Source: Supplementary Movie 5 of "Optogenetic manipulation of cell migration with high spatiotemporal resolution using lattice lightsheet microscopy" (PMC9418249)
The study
The authors adapt a lattice lightsheet microscope so that a positionable Bessel beam can stimulate light-sensitive proteins in living cells while the lattice sheet images them in 3D.

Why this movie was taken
It tests the most restricted of three stimulation schemes. A human U2OS osteosarcoma cell expresses CRY2olig, a protein that can oligomerise in blue light, fused to the red fluorescent protein mRuby3, imaged with 560 nm light. A single 488 nm Bessel beam, about 20 µm long and tilted 32.8° to the sample, is switched on once per volume scan, at one chosen plane in the centre part of the cell. Stimulation starts at stack 20 (1.00 min on the printed clock). The large panel is the XY' projection; the top and left strips are the XZ' and Y'Z' side projections. Colour codes depth, not brightness; in the side views red lies nearest the flat side of the cell, with yellow and green further from it. The grey line is the cell edge. One stack every 3 s, stacks 0 to 60 (3 min). No scale bar in the frames.

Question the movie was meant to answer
Does the distribution of CRY2olig-mRuby3 change when one spot is stimulated, and if so where, at what depth and when?

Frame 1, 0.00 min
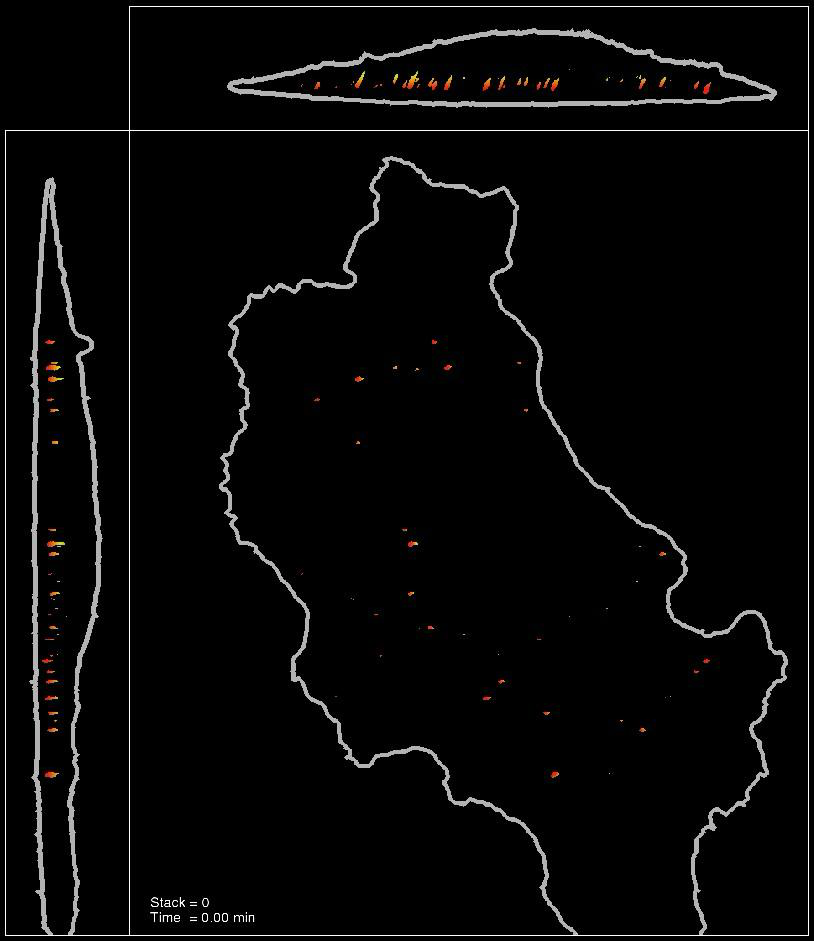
This is a spread human U2OS cell that carries CRY2olig, a plant cryptochrome variant, fused to mRuby3. In the dark CRY2olig is mostly dispersed. Blue light absorbed by its flavin cofactor changes the protein's shape so that copies bind each other, and dispersed molecules gather into clusters; in other work small clusters of this variant came apart within 10 min of darkness, while large ones lasted at least an hour (PMC5601944). The 560 nm imaging light should barely excite the flavin, so the cell can be watched without being triggered. The experiment asks whether one blue beam through the cell's centre makes clusters only there, or whether activated molecules diffuse away and cluster elsewhere.

The cell is now unstimulated, a minute before the beam. It holds about twenty clear puncta and some fainter specks, scattered, with no concentration at the centre. Nearly all lie low in the cell, toward its flat side, while the taller part above them is almost empty. The broad gap across the thick middle probably includes the nucleus, though nothing here labels it. The puncta may be oligomers formed spontaneously or by stray light, or mRuby3 held in lysosomes; the frame cannot separate these. The dispersed pool falls below the display threshold: unthresholded slices of what appears to be this same cell, with the same outline and puncta, show diffuse protein throughout, the thick middle and its dark nucleolus-like spots included. Darkness here therefore does not mean absence of protein. These puncta are the baseline.

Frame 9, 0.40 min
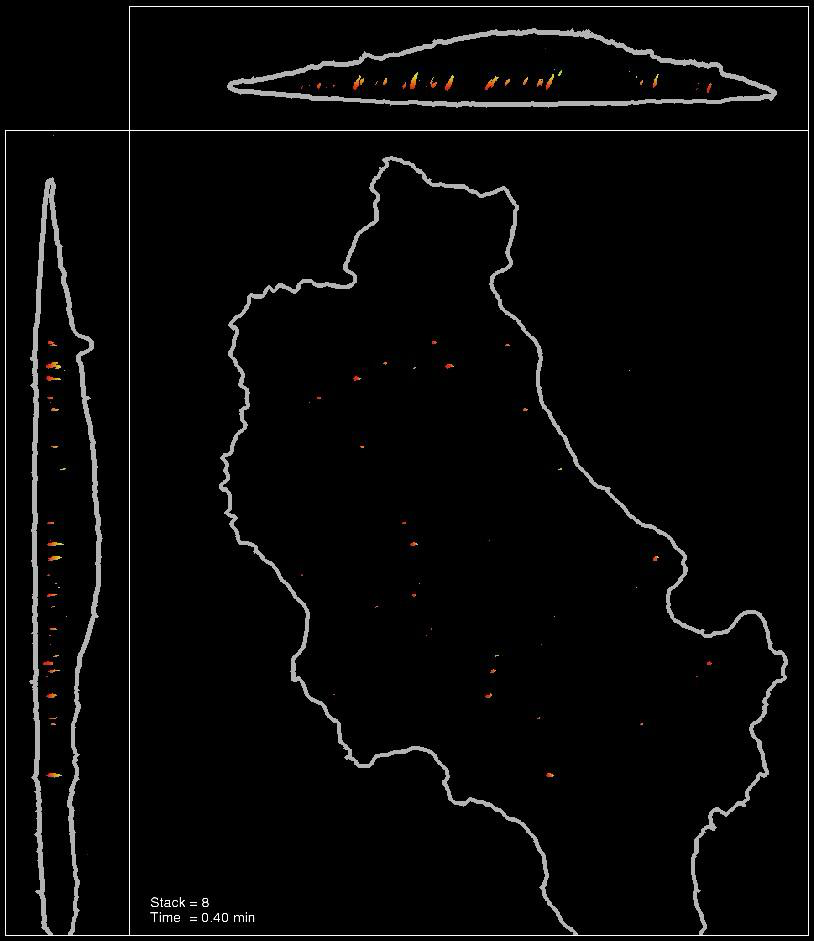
CRY2olig is not clustering further, so the cell is holding its dark baseline: after eight stacks of 560 nm imaging, the puncta are no more numerous, and none gather at the centre where the beam will go. If the imaging light were driving appreciable oligomerisation, clusters should have accumulated over these 24 s. This supports the assumption that the cell can be watched without being triggered, though slower or sub-threshold assembly would go unseen.

Most of the stronger puncta can be followed throughout, wandering only about one or two of their own widths and staying low in the cell. They are therefore lasting bodies, either stable aggregates hemmed in by crowded cytoplasm or mRuby3 held in organelles; their motion does not tell these apart. The faintest specks come and go between stacks, and one lies outside the cell, so some are probably noise near the display threshold rather than oligomers forming and dissolving.

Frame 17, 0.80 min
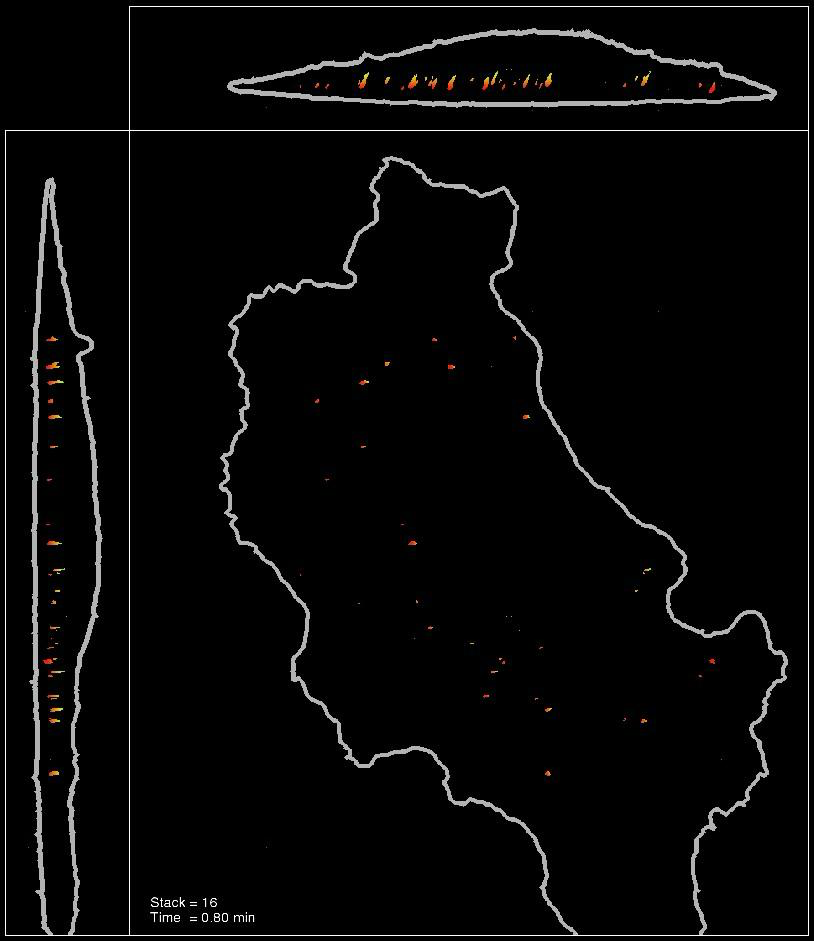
CRY2olig is still in its dark state 12 s before the beam, and the cell shows no net gain in clusters. A few more faint specks appear in the lower-central cytoplasm than at 0.40 min, but their number rises and falls between stacks, so they are not evidence of assembly. Any later build-up must exceed this flicker to count as a response to blue light.

The lasting puncta move independently. Some barely shift, while the one beside the inward bend of the cell edge creeps a couple of its own widths over the 24 s and rises slightly from the flat side. Drift of the whole cell would carry all of them together, so each probably sits in its own local surroundings, held in crowded cytoplasm or attached to an organelle or the cytoskeleton. Slow creep of this kind does not require motor transport. The cell outline stays identical throughout, so it was probably drawn once and cannot show whether the edge moves.

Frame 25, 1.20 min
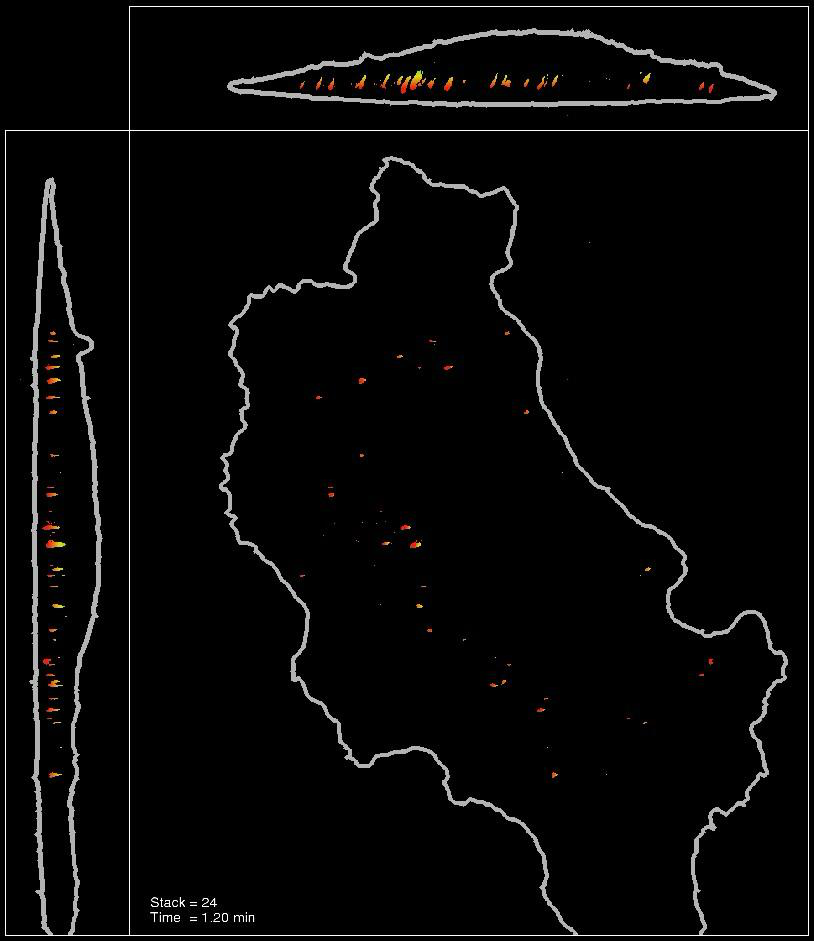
CRY2olig has begun to cluster locally, with growth above baseline within 3 to 6 s of the first blue pulse. In the centre-left of the cell, a lasting punctum enlarges. A faint speck beside it, already present intermittently before stimulation, grows steadily from 1.00 min, a third body appears nearby by 1.05 min and strengthens, and another nearer the cell edge also grows. The area these occupy roughly doubles by 1.05 min and is nearly five times baseline at 1.20 min, when fine specks first appear between them in cytoplasm that was empty before. Puncta in the upper cell and the far lobe show no comparable gain, which argues against a general rise in signal.

The strongest growth is still low in the cell, although the enlarged pair now reaches somewhat further from the flat side. Photoactivated molecules are probably diffusing from the beam and binding existing oligomers, which act as seeds; the fine specks suggest that new clusters are starting as well. Such growth makes at least these bodies more likely to be oligomers than lysosomal mRuby3. The beam is not marked here, but the activation site circled in a companion raw recording of this cell falls beside the enlarged pair, so the growth starts where the light enters.

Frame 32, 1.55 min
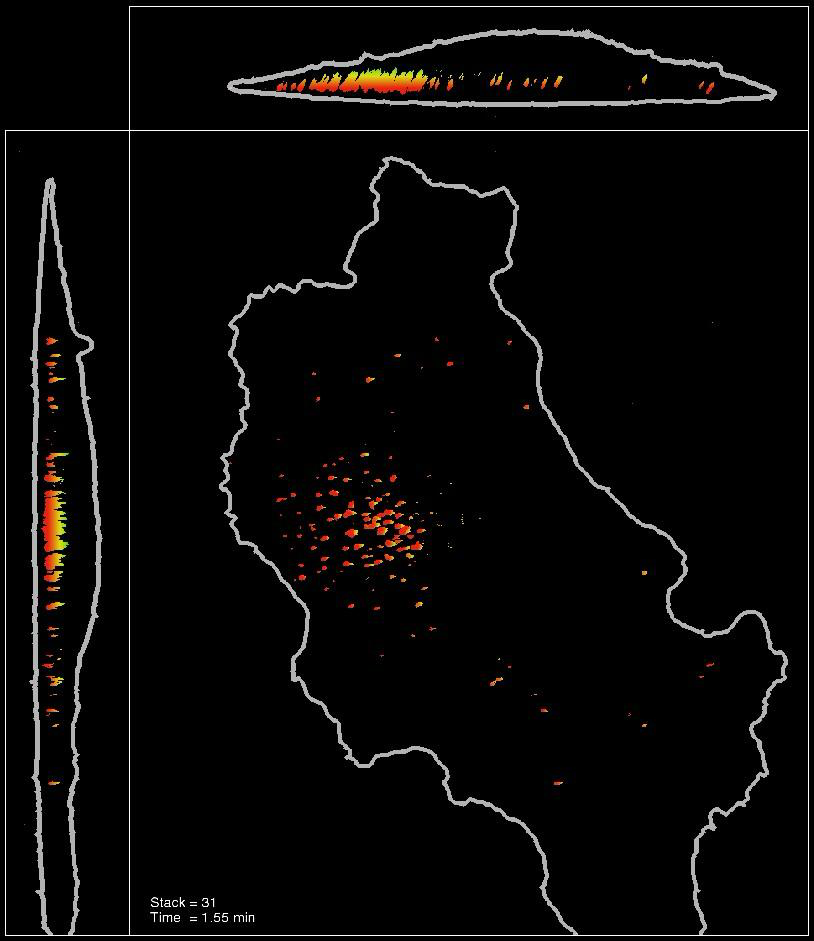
CRY2olig is now nucleating many new clusters in one patch of centre-left cytoplasm, around the activation site. About a dozen fine clusters join the first bodies at 1.25 min and some thirty more by 1.45 min. By 1.40 min the patch has widened toward the near cell edge, and afterwards existing clusters mostly enlarge while the patch spreads more slowly. New nucleation, rather than capture by old seeds, now dominates. Because the first bodies were already growing from the first pulses, this is an accelerating rise rather than a burst after a silent lag; small clusters growing up to the display threshold would make it look sudden.

The front advances as new, smaller clusters appear further out, not by clusters migrating. Activated molecules probably diffuse outward until captured, though weaker light around the beam could contribute. Distant puncta do not grow, so activation remains local. The patch reaches higher than before: it stays low compared with the thick middle, but this part of the cell is thin, and clusters span about 70% of its local height, with some axial blur. It stops abruptly toward the thick middle, where only fine, higher specks appear. The nuclear margin probably lies near this boundary, since unthresholded slices place nucleolus-like spots just beyond it.

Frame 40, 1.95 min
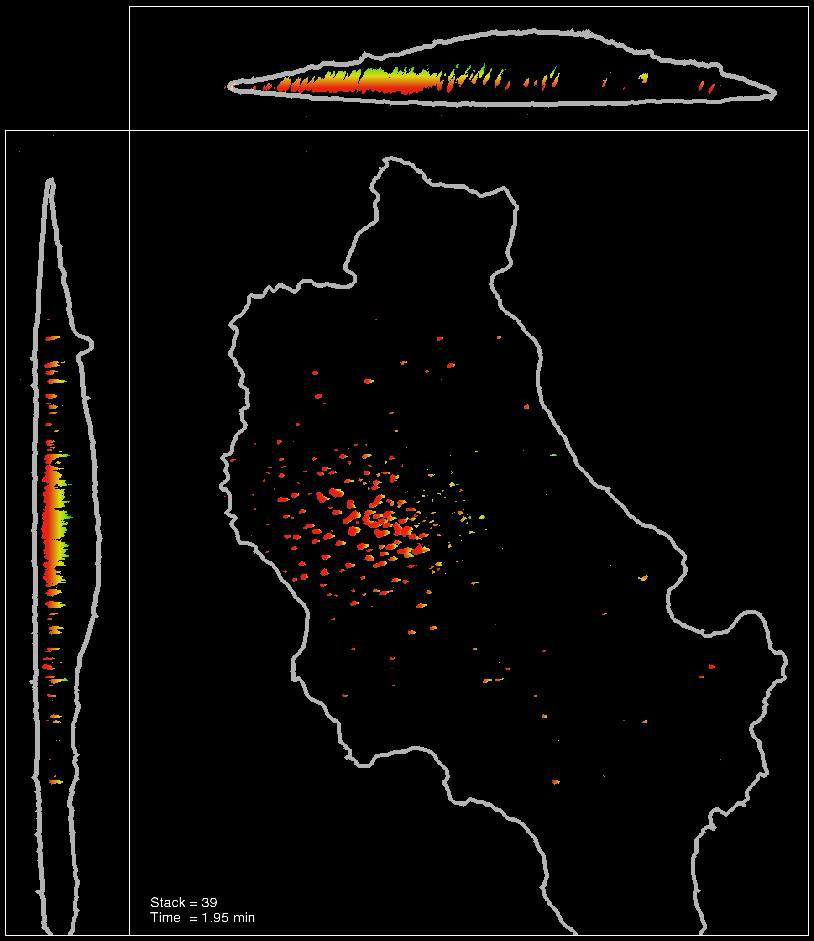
CRY2olig has moved mainly into a growth phase: clusters in the centre-left patch enlarge while few new ones appear among them. Activated molecules are probably binding existing clusters faster than they start new ones. Several neighbours at the densest part now seem to touch and may be coalescing, though overlap in projection could look the same.

New nucleation persists at the margins. Fine, low clusters appear nearly to the near cell edge, and from about 1.70 min smaller, higher ones multiply toward the thick middle. These sit at mid-height and probably lie over or inside the nucleus, so the nucleus does not simply exclude clusters. Nor is it short of protein: unthresholded slices show the dispersed pool there too. In other work CRY2olig clusters in both nucleus and cytoplasm (PMC5482817), and other cells of this study form fine, crowded clusters over the nucleus, so the small size may reflect the nuclear interior. The tilted beam, which may reach this side at greater height, could also contribute.

Some older puncta just above the patch also enlarge, consistent with seeds capturing escaped activated protein. The far lobe shows no clear gain, so the response, though spreading, remains local.

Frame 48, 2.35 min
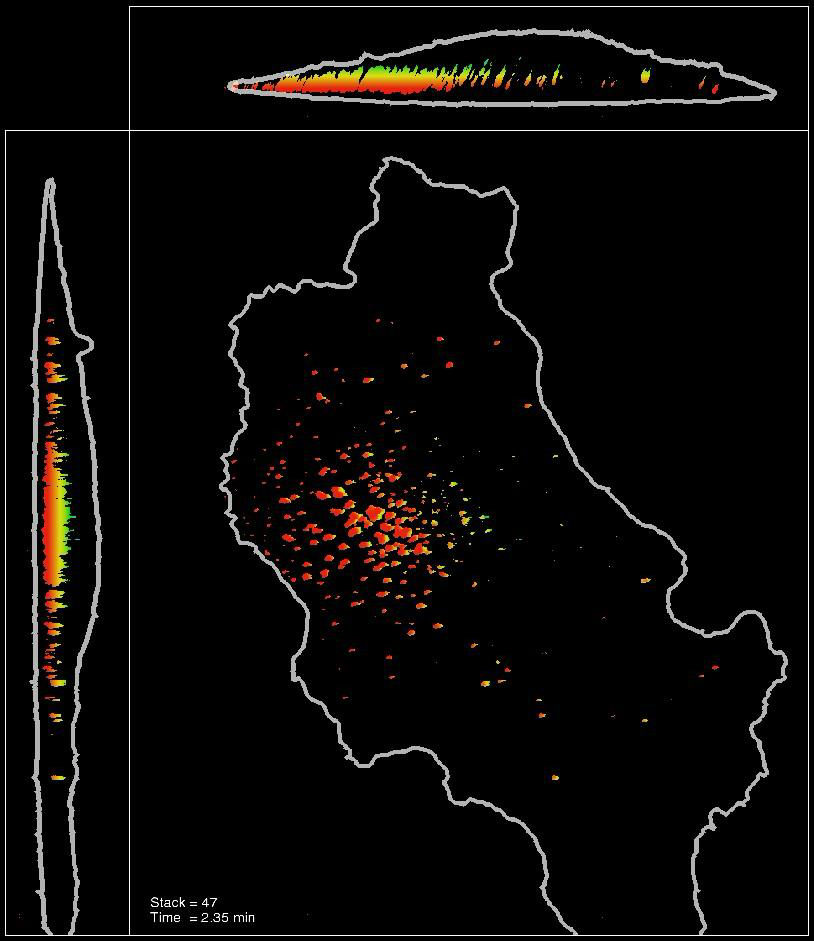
CRY2olig clustering is slowing inside the centre-left patch but not around it. Clusters within the patch enlarge at about half their earlier rate, while the area gained elsewhere continues as fast as before. With the beam assumed to pulse every stack, this probably means that dispersed protein near the beam is running down while activated molecules still escape to regions where it remains. The dispersed pool is below threshold here, but in other cells of this study it fades as clusters grow.

In the densest part, a curved chain of touching clusters draws together between about 2.00 and 2.35 min into one compact body, as fusion would; growth and overlap in projection could mimic this.

The margins advance on every side. Fine, low clusters line the near cell edge and extend up among the older puncta above the patch, several of which have grown two- to sixfold since before the beam; others appear in the lower cytoplasm next to the patch, and smaller mid-height ones multiply toward the thick middle. The lasting punctum beside the inward bend of the cell edge, beyond the thick middle, has about doubled, so some activated protein may travel that far. The far lobe and the lowest puncta do not change, so escaping protein is probably captured, diluted or reverts before reaching them.

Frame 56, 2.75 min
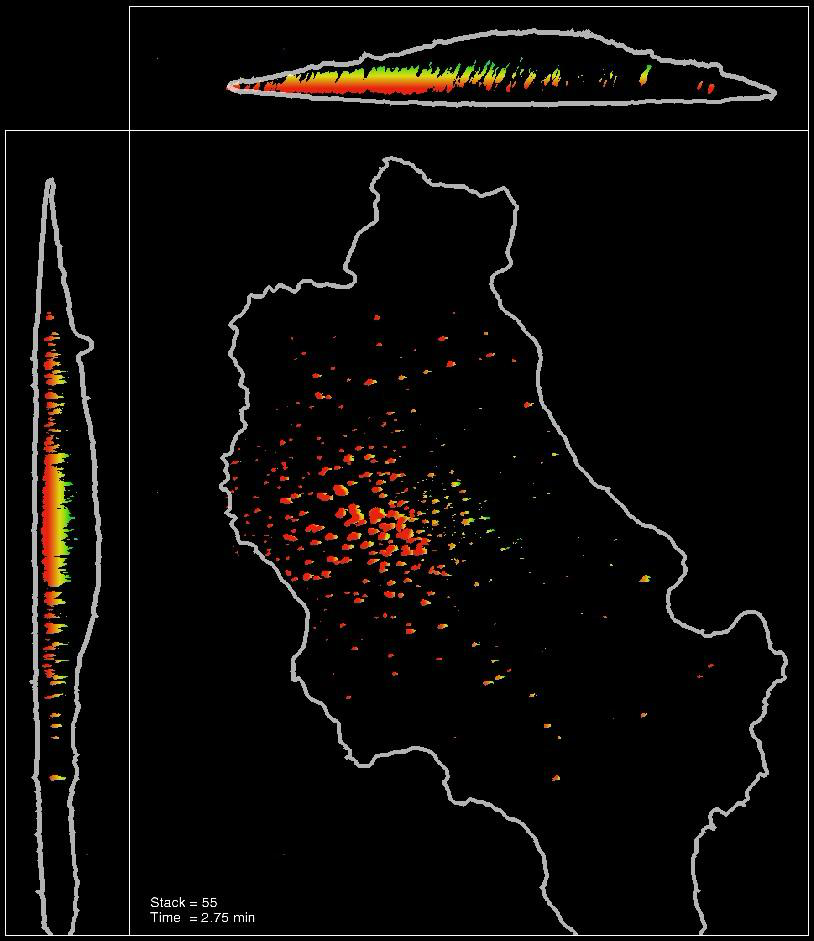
CRY2olig clustering in the centre-left patch is close to a plateau, but only there: its clusters change little in size, while those outside it keep gaining area at the same rate as before. Assembly within the patch is now probably limited by the supply of dispersed protein, with loss from clusters partly offsetting capture. Activated molecules that leave the patch probably still find unassembled partners further out. Nothing here measures supply or loss.

At the core, the compact body formed earlier keeps its shape. Beside it, an elongated cluster and its neighbour come together at about 2.45 min and stay angular and lobed instead of rounding. Clusters in contact therefore behave differently, and projection overlap remains possible, so neither fluid fusion nor gel-like contact is settled.

The advance continues on all sides. Clustered area rises by more than half toward the near cell edge, and by about a third to two-fifths toward the thick middle, in the lower cytoplasm next to the patch and in the upper cell. The upper-cell gain is not flicker: its clusters now cover about five times their baseline area, far beyond the earlier variation, and several persist between stacks. The punctum beside the inward bend has grown to about three times its earlier area. The far lobe keeps only its few old puncta, so the response remains regional after about 105 s of stimulation.

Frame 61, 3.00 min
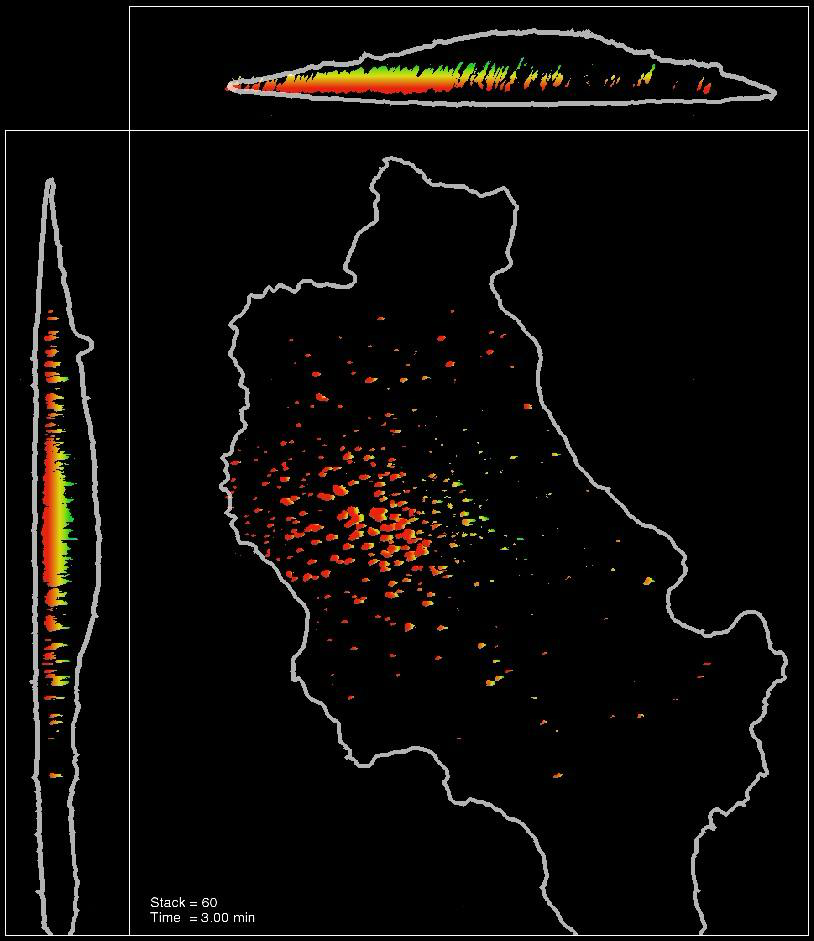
CRY2olig remains at its clustered plateau inside the centre-left patch: over these last 15 s the clusters jostle by less than about a cluster width, with no clear net growth or dissolution. The compact body at the core and the lobed one beside it both keep their shapes, so their contacts still do not reveal whether the clusters are fluid or gel-like.

Outside the patch, assembly has not finished. The small mid-height clusters toward the thick middle gain most, and those near the cell edge increase slightly. The upper cell and the lower cytoplasm hold their earlier gains with little further change. The far lobe still gains nothing lasting, which makes it an internal control against a general brightening.

The single beam therefore produced a regional response, detectable within 3 to 6 s. The patch around the activation site had about four-fifths of its final clustered area within a minute, but the whole cell had less than two-thirds, because clusters kept appearing and growing further out, probably by diffusion of activated protein. The patch occupies a thin region, where clusters span most of the local height, so its low position partly reflects cell shape. Recording ends without a dark period, so reversibility remains untested here.

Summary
CRY2olig-mRuby3 is mostly dispersed in the dark. Blue light lets copies bind one another, and the clusters this produces stand out above the display threshold. From 0.00 to 0.80 min the U2OS cell held only about twenty clear puncta, so 560 nm imaging did not visibly trigger assembly. Stimulation began at 1.00 min. Within 3 to 6 s a few bodies centre-left in the cell began to grow, beside the activation site circled in a companion raw recording of this cell. From 1.20 to 1.45 min dozens of new clusters nucleated around them, and by 1.55 min they formed a dense patch. Growth then overtook nucleation within it, and by about 2.75 min the patch neared a plateau, probably because dispersed protein was running down. Outside it, clustered area kept rising almost steadily: toward the near cell edge, the thick middle, the adjoining lower cytoplasm and the upper cell, which reached about five times its baseline. One old punctum beyond the thick middle grew about threefold. The far lobe kept only its old puncta.

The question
Yes, the distribution changes. Clusters build up centre-left in the cell, detectable from 1.05 min, clear at 1.20 min, abundant by 1.55 min and near plateau in the patch by 2.75 min, while its surroundings still gain at 3.00 min. They start near the flat side, span most of the thin local height, and reach about mid-height toward the thick middle, whose upper part stays empty. The same display shows clusters up to the top of other cells stimulated more broadly, so that emptiness is not simply a display limit. Frames at 0.00 and 0.80 min give the baseline; 1.55, 2.35 and 3.00 min show the response and its spread. The movie answers where and when clearly, but depth and confinement only partly: axial blur stretches bright clusters, the beam is unmarked here, dispersed protein is hidden, and there is no unstimulated cell over the same later period, although the unchanged far lobe argues against general brightening.

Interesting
First, large low clusters give way abruptly to smaller, higher ones toward the thick middle. Unthresholded slices show dispersed protein and nucleolus-like spots there, so the nucleus probably begins near this boundary and does not lack protein. Its interior may keep clusters small, or the tilted beam may shape the pattern. I am moderately sure of the boundary, unsure of its cause. A far-red nuclear marker and a moved beam would separate these.

Second, a few bodies grew from the first pulses, and dozens of fine clusters became visible about 15 s in. This looks like accelerating assembly rather than a silent lag: slow growth up to the display threshold could make it seem sudden, and in a companion cell given the weakest tested energy the rise was also gradual. I am fairly sure of the early growth, less of whether new clusters need a threshold concentration. Repeating the single-beam test at several energies, without display thresholding, would test it.

Third, touching clusters at the patch's core behaved differently: a curved chain drew together into one compact body by about 2.35 min, while a neighbouring pair joined and stayed lobed to 3.00 min. Some may fuse while others hold gel-like contacts. Confidence is low, given projection overlap and thresholding. Photobleaching half a cluster and tracking recovery, plus a dark period to test reversibility, would help.

